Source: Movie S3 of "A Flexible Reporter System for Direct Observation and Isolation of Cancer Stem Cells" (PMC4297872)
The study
The authors build a lentiviral fluorescent reporter, SORE6, driven by six repeats of a SOX2/OCT4 response element and a minimal CMV promoter, to mark candidate cancer stem cells. They test the properties of marked and unmarked cells in human breast cancer cell lines, primary tumour cultures and mouse xenografts.

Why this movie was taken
It is the untreated (vehicle only) control for a companion movie of chemotherapy-treated cells. The paper names the companion's drug inconsistently (paclitaxel in the title, 50 nM doxorubicin in the legend). Cells are an unsorted culture of the human breast cancer line MCF10Ca1h transduced with SORE6-GFP. Grey is phase contrast, showing all cells; green is destabilised copepod GFP, reporting SOX2/OCT4-responsive reporter activity (SORE6+ cells). Single panel, IncuCyte live imaging with a 20x objective, one image every 3 h over 39 h; the printed clock runs from day 0, 0:00 to day 1, 15:00. Scale bar 200 µm.

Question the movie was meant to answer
Without drug, how do GFP-positive and GFP-negative cells behave (number, shape, division, survival) over the same period as the treated culture?

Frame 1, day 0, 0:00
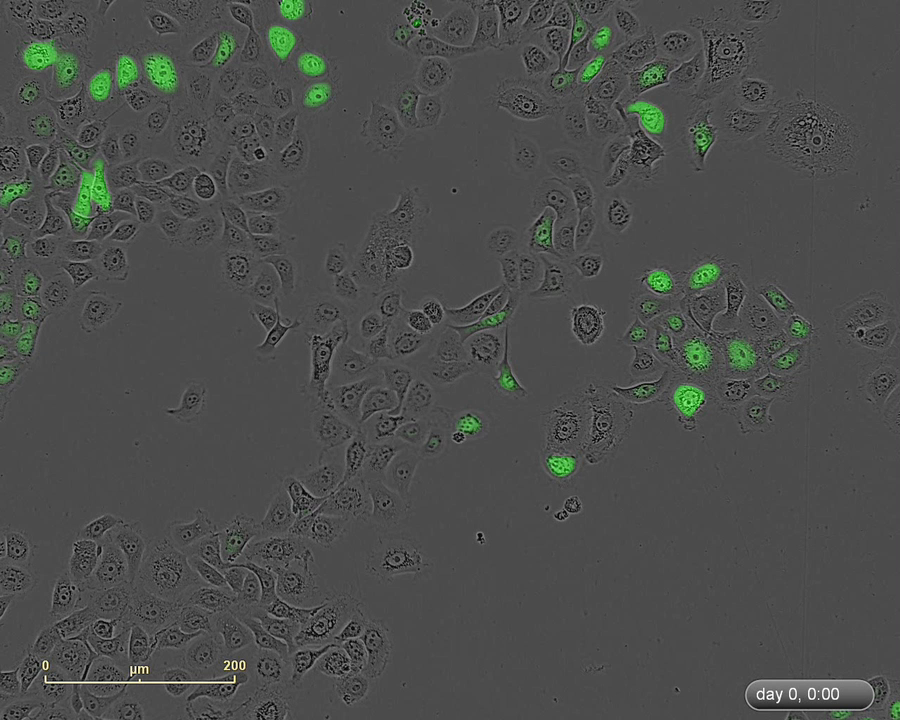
MCF10Ca1h cells are HRAS-transformed descendants of the MCF10A breast epithelial line. They grow attached, holding neighbours in islands while remaining motile. In each transduced cell, SOX2 and OCT4 (or closely related factors) can bind the SORE6 repeats and drive a copGFP that is destabilised so it is degraded quickly. Brightness therefore reports the recent balance of synthesis and breakdown rather than a permanent label, and a cell can gain or lose signal within the movie. With vehicle only, the experiment asks how the positive and negative cells divide, survive and change state when no drug is selecting between them.

The culture starts subconfluent and mostly healthy: spread cells form cohesive islands over about half of the field, leaving room to grow. A few compact, rounded cells could be in mitosis or detaching, and small blebbed clusters suggest some background death. A few very large, flat cells lack visible GFP and are probably polyploid or senescent.

Reporter-positive cells are a minority, very roughly one in five, ranging from faint to intense. They are clustered: one side of the upper island holds about half of all the reporter signal, most cells of one small isolated island express GFP, and the large lower island is almost entirely negative. That patchiness suggests related cells inheriting a reporter state, though local signalling or differences in lentiviral integration could also produce it.

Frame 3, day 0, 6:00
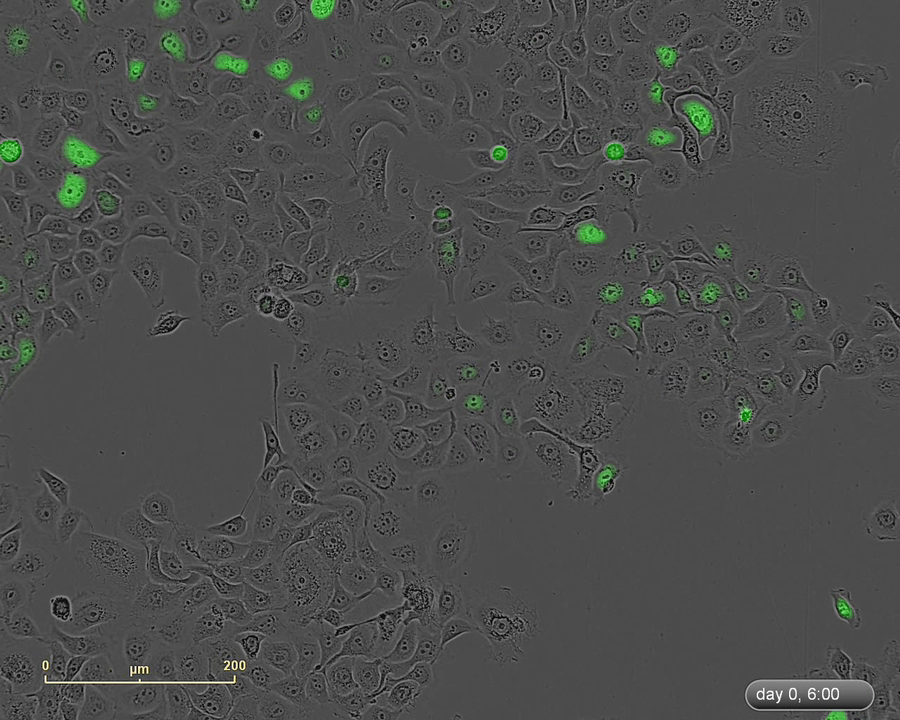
The islands are merging, because the cells are migrating and spreading onto bare substrate while they also proliferate. The gap between the upper and central islands has largely filled, and the once isolated reporter-rich island now joins its neighbours. Six hours is short for a doubling, so migration and spreading probably account for much of this coverage.

Both reporter states appear to be cycling: rounded cells and tight, paired doublets, probably mitoses and new daughters, occur with and without GFP. A few dark, shrunken bodies persist, but there is no widespread death.

Many cells in the reporter-rich island are now fainter, while other cells stay intense, arguing against a simple loss of detection. Reduced SORE6 drive with rapid copGFP turnover would explain this, though division, spreading and mixing with negative neighbours could contribute. A pair of intense elongated cells in the upper island has apparently broadened without losing signal, so shape and reporter state are not tightly linked. The largest flat cell remains GFP-negative and undivided.

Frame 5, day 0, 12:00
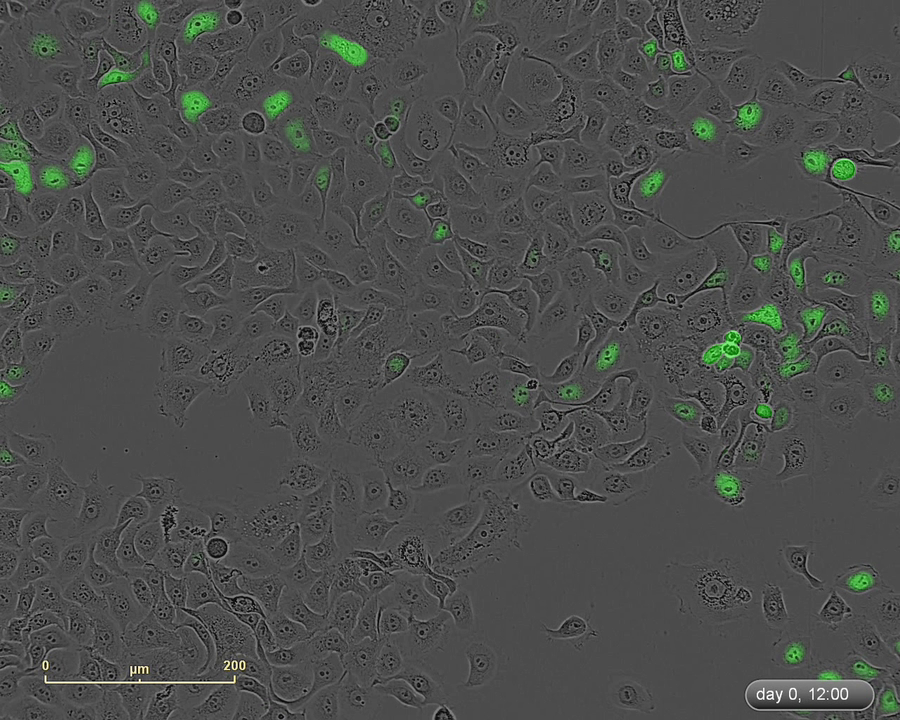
The culture is still expanding, and cells of both reporter states appear to be dividing. In the reporter-rich region a tight pair of intensely positive rounded cells looks like newly separated daughters, and another positive cell has rounded beside the shrinking upper gap. If the pair is what it seems, copGFP is shared between daughters and the reporter state persists through division, at least briefly. GFP-negative cells are rounding too, so neither state is obviously arrested.

The fading reported at 6:00 was not sustained: several cells in this region now shine strongly, including well-spread ones, so rounding alone cannot explain it. Renewed SORE6 drive is likely, though cell movement into the area and inheritance from bright parents could also contribute. The lower island stays almost entirely negative, so positivity is not rising uniformly with crowding.

Migration continues to close bare areas, with stretched cells bridging the gap's margin. Isolated blebbed or granular bodies suggest only low background death.

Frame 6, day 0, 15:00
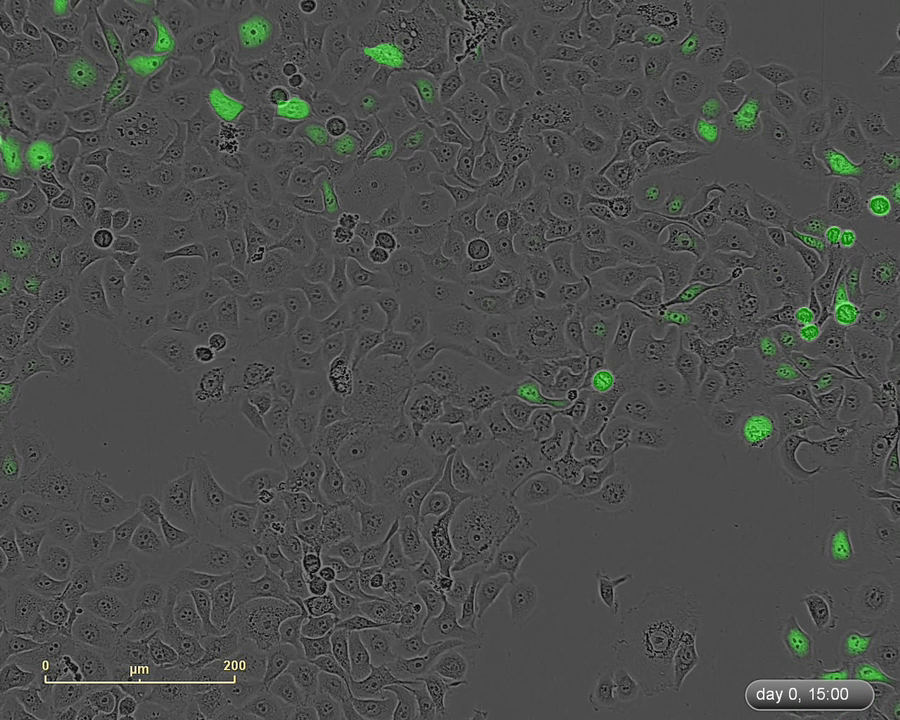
Reporter-positive cells are dividing actively without drug. In the reporter-rich region, one positive cell has rounded with a dark bar across it, consistent with a metaphase plate, probably the elongated positive cell that lay spread nearby. Two tight pairs look like separating daughters, both GFP-positive, so the signal is still present in both as division ends. GFP-negative cells are also rounding and forming doublets across the main sheet, so this is not a proliferative burst confined to one state.

Many spread positive cells here have dimmed again, so the rise at 12:00 was not sustained. Partitioning copGFP between daughters, which then flatten, may contribute: two faint neighbours by the upper gap could be daughters of the bright cell formerly there. Changing SORE6 drive remains possible. Rounding thickens the cell, so mitotic brightness need not mean stronger transcription.

The sheet continues to invade the upper gap, while scattered blebbed bodies still indicate only limited death.

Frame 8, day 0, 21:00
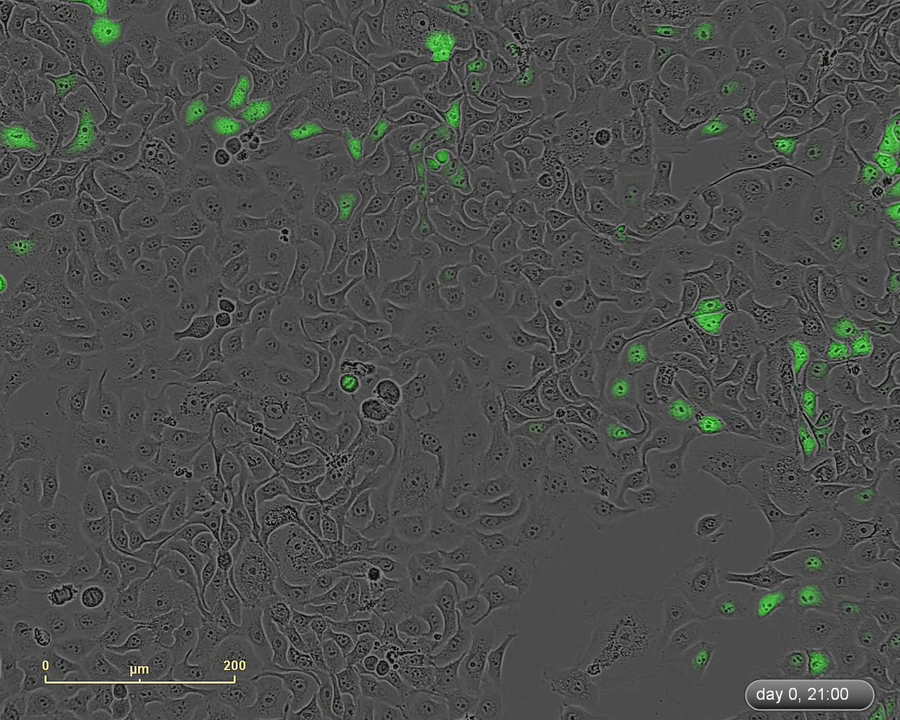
Positive cells are completing division and respreading: the intensely rounded cells of the reporter-rich region are gone, and flattened GFP-positive cells occupy the area. The signal there had halved by 18:00, then recovered as several spread cells were bright again by 21:00. Flattening and sharing copGFP between daughters could explain the dip, while the recovery suggests renewed synthesis, with some cell movement into the area. Two adjoining bright cells lengthened and then broadened; whether they are sisters is uncertain. A second, smaller group of positive cells has advanced inward from the outer edge of the lower gap, so migration also redistributes the reporter state.

In the mostly negative lower island, two rounded doublets showed faint GFP in both members at 18:00, but their surroundings look negative again by 21:00. Rounding probably lifted weak signal above the display threshold, so "negative" may include low expressers. In the central sheet at 18:00, one tight rounded pair had GFP in only one member, which could be unequal inheritance or two unrelated neighbours.

Cells of both states remain mitotic: one rounded cell in the central sheet shows GFP, while GFP-negative cells are also rounded or paired. Migration and proliferation have narrowed every gap, with only scattered dying bodies. A giant flat, GFP-negative cell at the lower gap has elongated without dividing. It is a different cell from the large flat one first seen beside the upper island, which appears to have migrated out of view.

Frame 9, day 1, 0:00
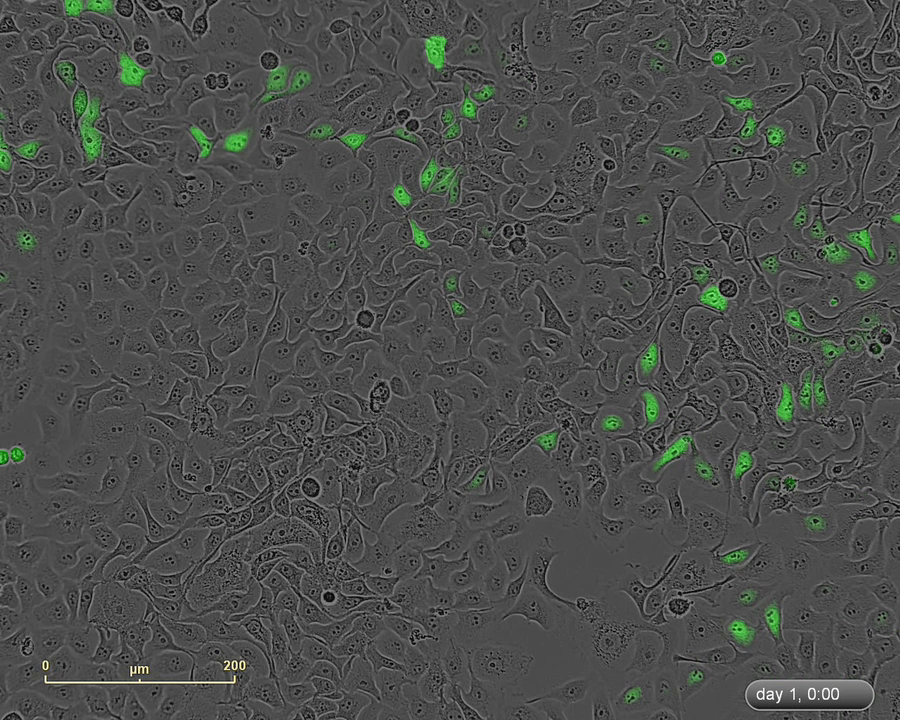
The untreated culture is approaching confluence, and its reporter-positive cells are moving and changing shape readily. The sheet has almost sealed the upper gap, with thin stretched cells bridging what remains, and has advanced into the lower one. In the reporter-rich region many positive cells are now elongated, and the tight bright cluster at its outer edge has given way to more scattered, unequally bright cells. Migration, with some loss of signal, would explain this, though at 3 h spacing individual identities are uncertain.

Division continues in both states: a rounded GFP-positive pair, probably daughters, has appeared at the edge of the mostly negative side, while GFP-negative cells round up or form doublets elsewhere. The rounded positive cell in the central sheet has left no bright spread successor, fitting weak expression revealed by rounding, though death or detachment is possible. Positive cells remain a minority and the lower island stays almost entirely negative, so crowding alone is not switching SORE6 on. Death remains sparse.

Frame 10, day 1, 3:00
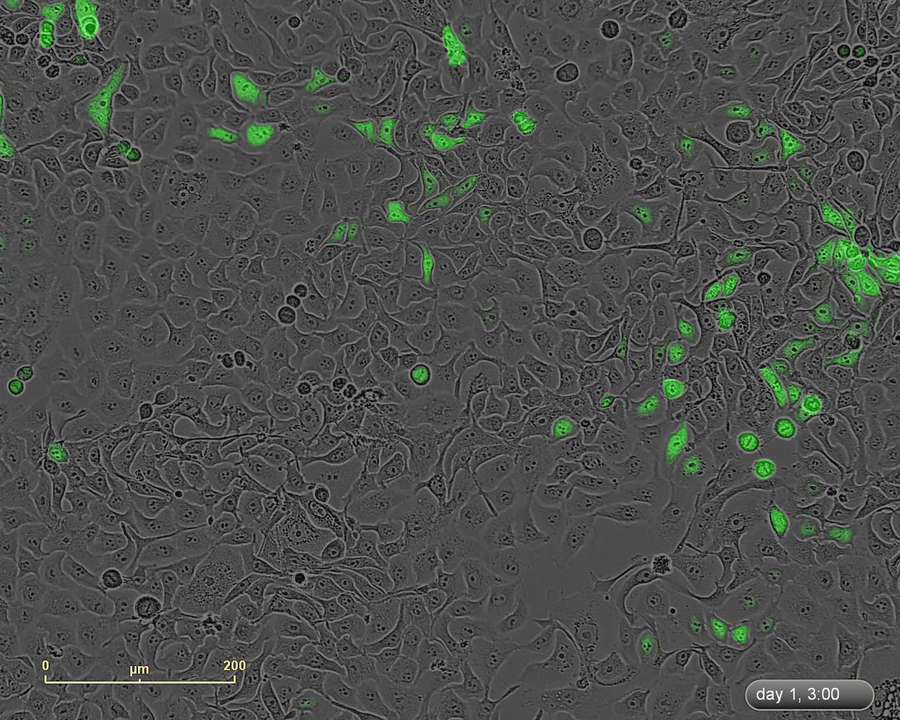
Reporter-positive cells are entering mitosis almost together. In the reporter-rich region, four neighbouring GFP-positive cells have rounded up where positive cells lay spread and elongated 3 h earlier. At least two have a dark bar across them, consistent with a metaphase plate. Rounding usually lasts about an hour or so, so these cells are probably closely matched in cycle phase, as recent sisters or cousins would be. That supports the idea that the patch is clonal, though chance or local cues remain possible. Their strong signal into mitosis is partly a thickness effect.

Division is not confined to this state: GFP-negative cells are rounded across the sheet, and one rounded positive cell stands alone in the mostly negative central area. A bright, crowded group has formed at the region's outer edge, probably through cells converging or moving in from outside the field, with renewed reporter synthesis also possible. The lower gap keeps shrinking, and clusters of small dark bodies indicate only limited death.

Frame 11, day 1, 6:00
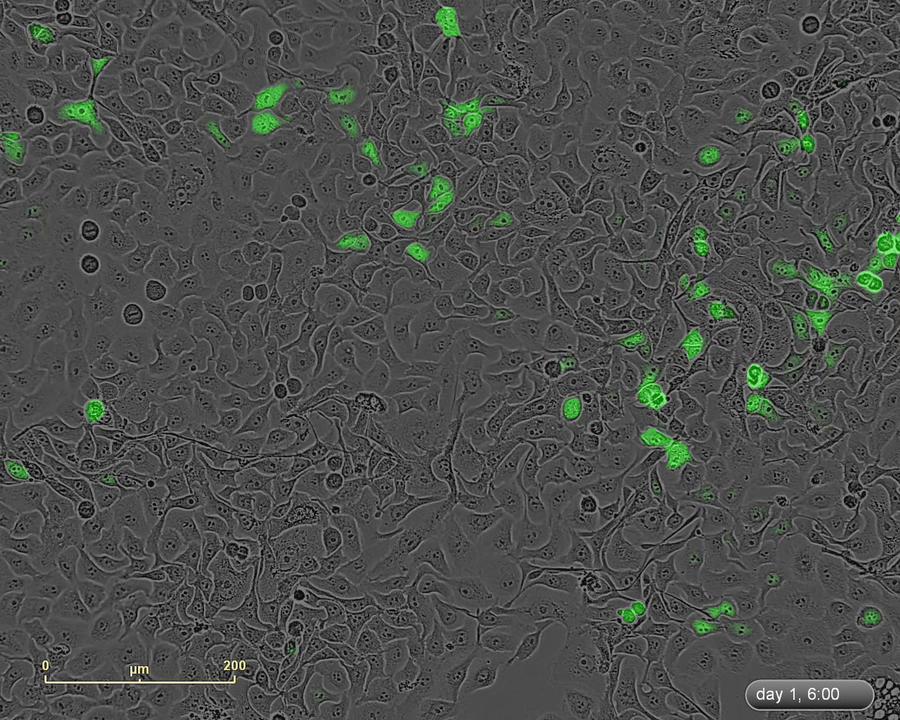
Reporter-positive cells have left the previous mitotic wave and are mostly respreading. The four rounded cells are gone and their old position is now mostly covered by flat, negative or faint cells. A moderately positive spread pair and a thick, overlapping bright group nearby may include their daughters, but eight bright successors cannot be accounted for. Migration, sharing of copGFP, flattening and breakdown outpacing synthesis probably all contribute; detachment cannot be excluded.

New divisions follow: at the outer edge a rounded pair split by a clear boundary looks like two daughters, both strongly positive, so signal again persists into both. The lone rounded positive cell in the central sheet also left no bright successor.

In the negative left part of the sheet, four near neighbours have now rounded, at least two with metaphase-like bars. Clustered mitosis is therefore not special to positive cells, and by itself is weak evidence that their patch is clonal. The lower gap is still closing, with few dying bodies.

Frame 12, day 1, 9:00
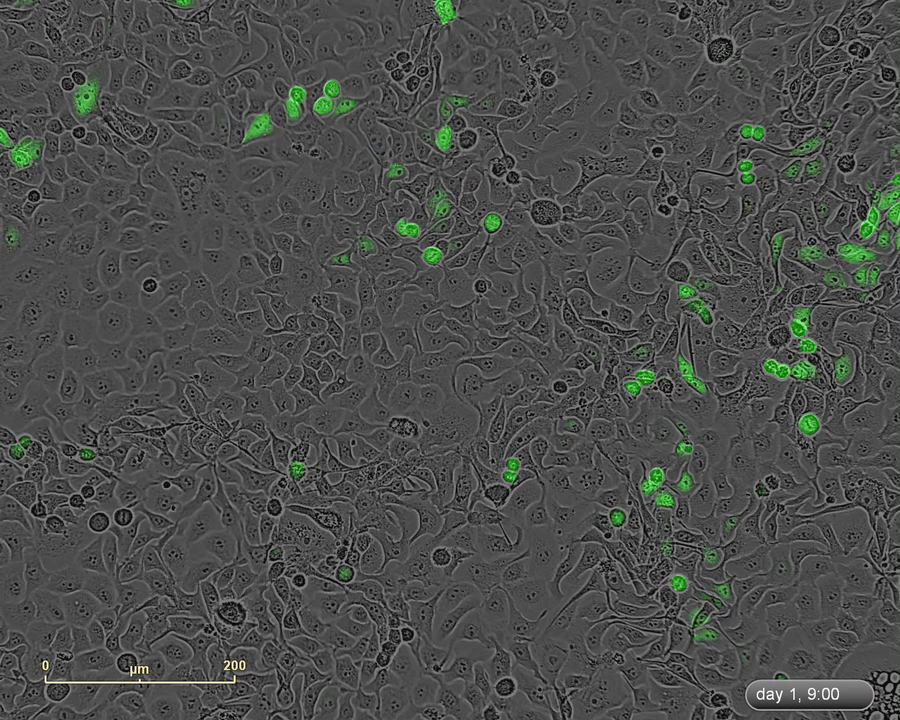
Both populations are in a broad burst of division, with markedly more compact, rounded bodies across the sheet than 3 h ago. In the upper island, two tight GFP-positive pairs have appeared where spread positive cells lay. One of two bright neighbours probably produced one pair, while the other still lies spread in almost the same place; a dimmer positive cell on the far side is the likeliest source of the second pair, though the parents cannot be assigned with certainty. Nearby, one spread positive cell seems to have become a doublet and two others have rounded. Several more positive doublets appear in the reporter-rich region, while the bright pair at its outer edge has probably flattened with signal intact.

These divisions should add positive cells, but the reporter pool is not growing with them: total signal across the field is about 15% lower than at 6:00. Turnover and sharing between daughters may already be offsetting synthesis, and rounding also makes weak expressers easier to detect.

GFP-negative cells form doublets too, and the four rounded cells on the left have mostly respread or moved on.

Several very large, granular, GFP-negative cells have also rounded, one to about 30 µm across against 17 µm or so for ordinary rounded cells, including ones previously flat. If this is mitosis, those cells are not senescent; contraction before detachment or death remains possible.

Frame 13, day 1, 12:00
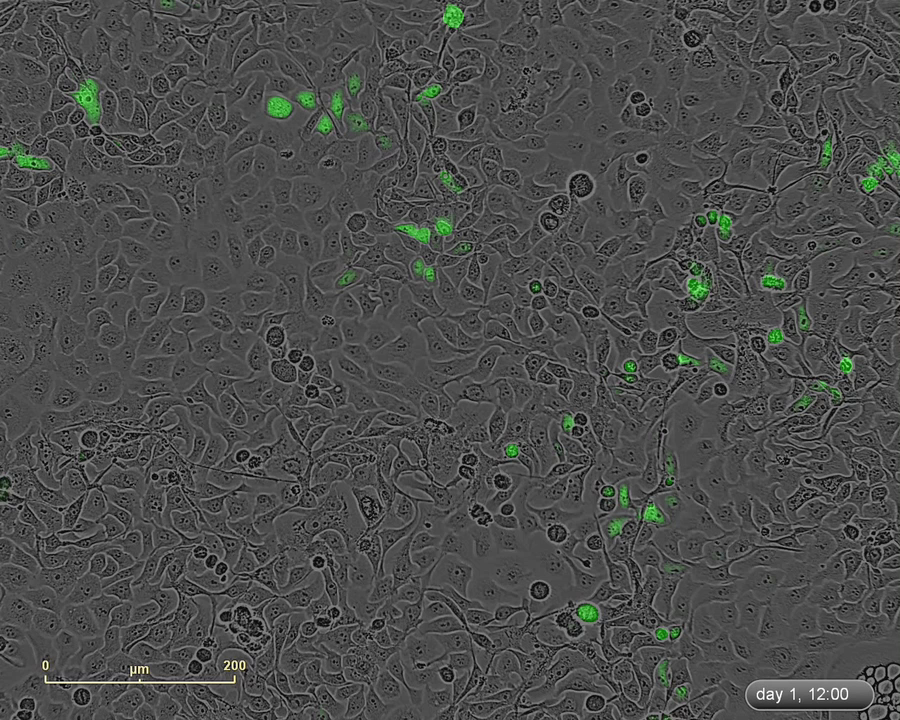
Reporter activity is falling across the culture while division goes on: total signal is about 40% lower than 3 h ago, although compact, rounded bodies are about as common as at 9:00. A few cells stay as intense as before, so detection has not simply dimmed. Daughters sharing copGFP, turnover outpacing synthesis, and positive cells leaving the field could all contribute.

The upper island gives the clearest view yet of reporter inheritance. Its two tight pairs have become four smaller, spread cells, all still GFP-positive, though together they carry roughly a third less signal than the pairs did. The bright spread cell beside them has probably become the large oval neighbour, with its signal intact. In the central sheet, a rounded positive cell has apparently become a dimmer pair.

In the reporter-rich region the signal has about halved. The large rounded cell has gone, probably leaving moderately positive, elongated daughters nearby. Weak doublets in the lower island have mostly lost visible signal, again suggesting low expressers revealed by rounding.

Some giant negative cells now lie where there are multi-lobed or multiple rounded bodies. One about 30 µm across has probably become two large rounded bodies, as a division would give, while a cluster of many bodies elsewhere could be a multipolar division or fragmentation. One granular mass also partly surrounds bright cells; overlap, cell engulfment and death are all possible. Elsewhere death remains limited.

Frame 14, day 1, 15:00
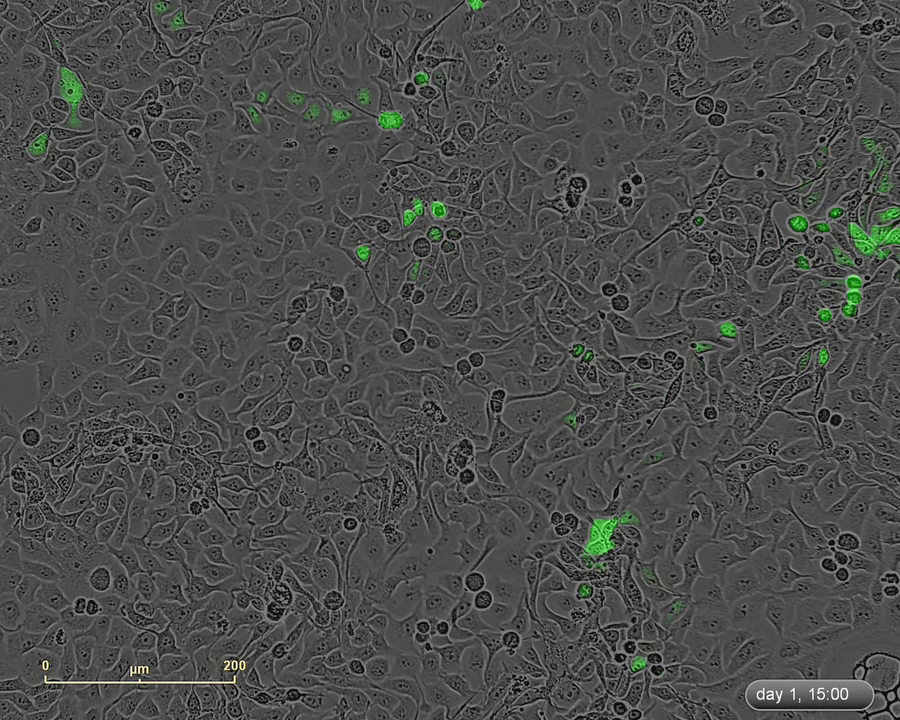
The untreated culture ends nearly confluent and still dividing, but with its reporter-positive cells reduced to their smallest share so far, very roughly one in twenty against one in five at the start. Negative cells have multiplied while positive ones dimmed, diluted their copGFP or left the field. In the upper island, which began with about half of the signal, the recent daughters are flatter and fainter but still detectably GFP-positive. The large oval cell beside them has gone from its place. A compact, equally bright cell now lies on the far side of the group, with a long process trailing back toward that place, so the oval cell may have migrated past its neighbours. Division into two faint cells nearby is the alternative.

In the reporter-rich region many scattered positive cells have dimmed or moved, while rounded cells and a bright, crowded spread group occupy the outer edge. Further down, several positive cells have probably converged into one tight, very bright patch; its total signal is close to that of the separate cells there 3 h earlier, so gathering and overlap explain most of it without much new synthesis. The bright cells beside the granular mass are no longer recognisable, leaving their fate unresolved.

GFP-negative doublets remain common. One giant rounded negative cell now looks two-lobed, which fits mitosis, although its dark granular texture would also fit death, and a few similar granular clusters lie elsewhere. Without drug, then, positive cells persist and divide, but as a shrinking, fluctuating minority in this field, within a sheet that mostly survives.

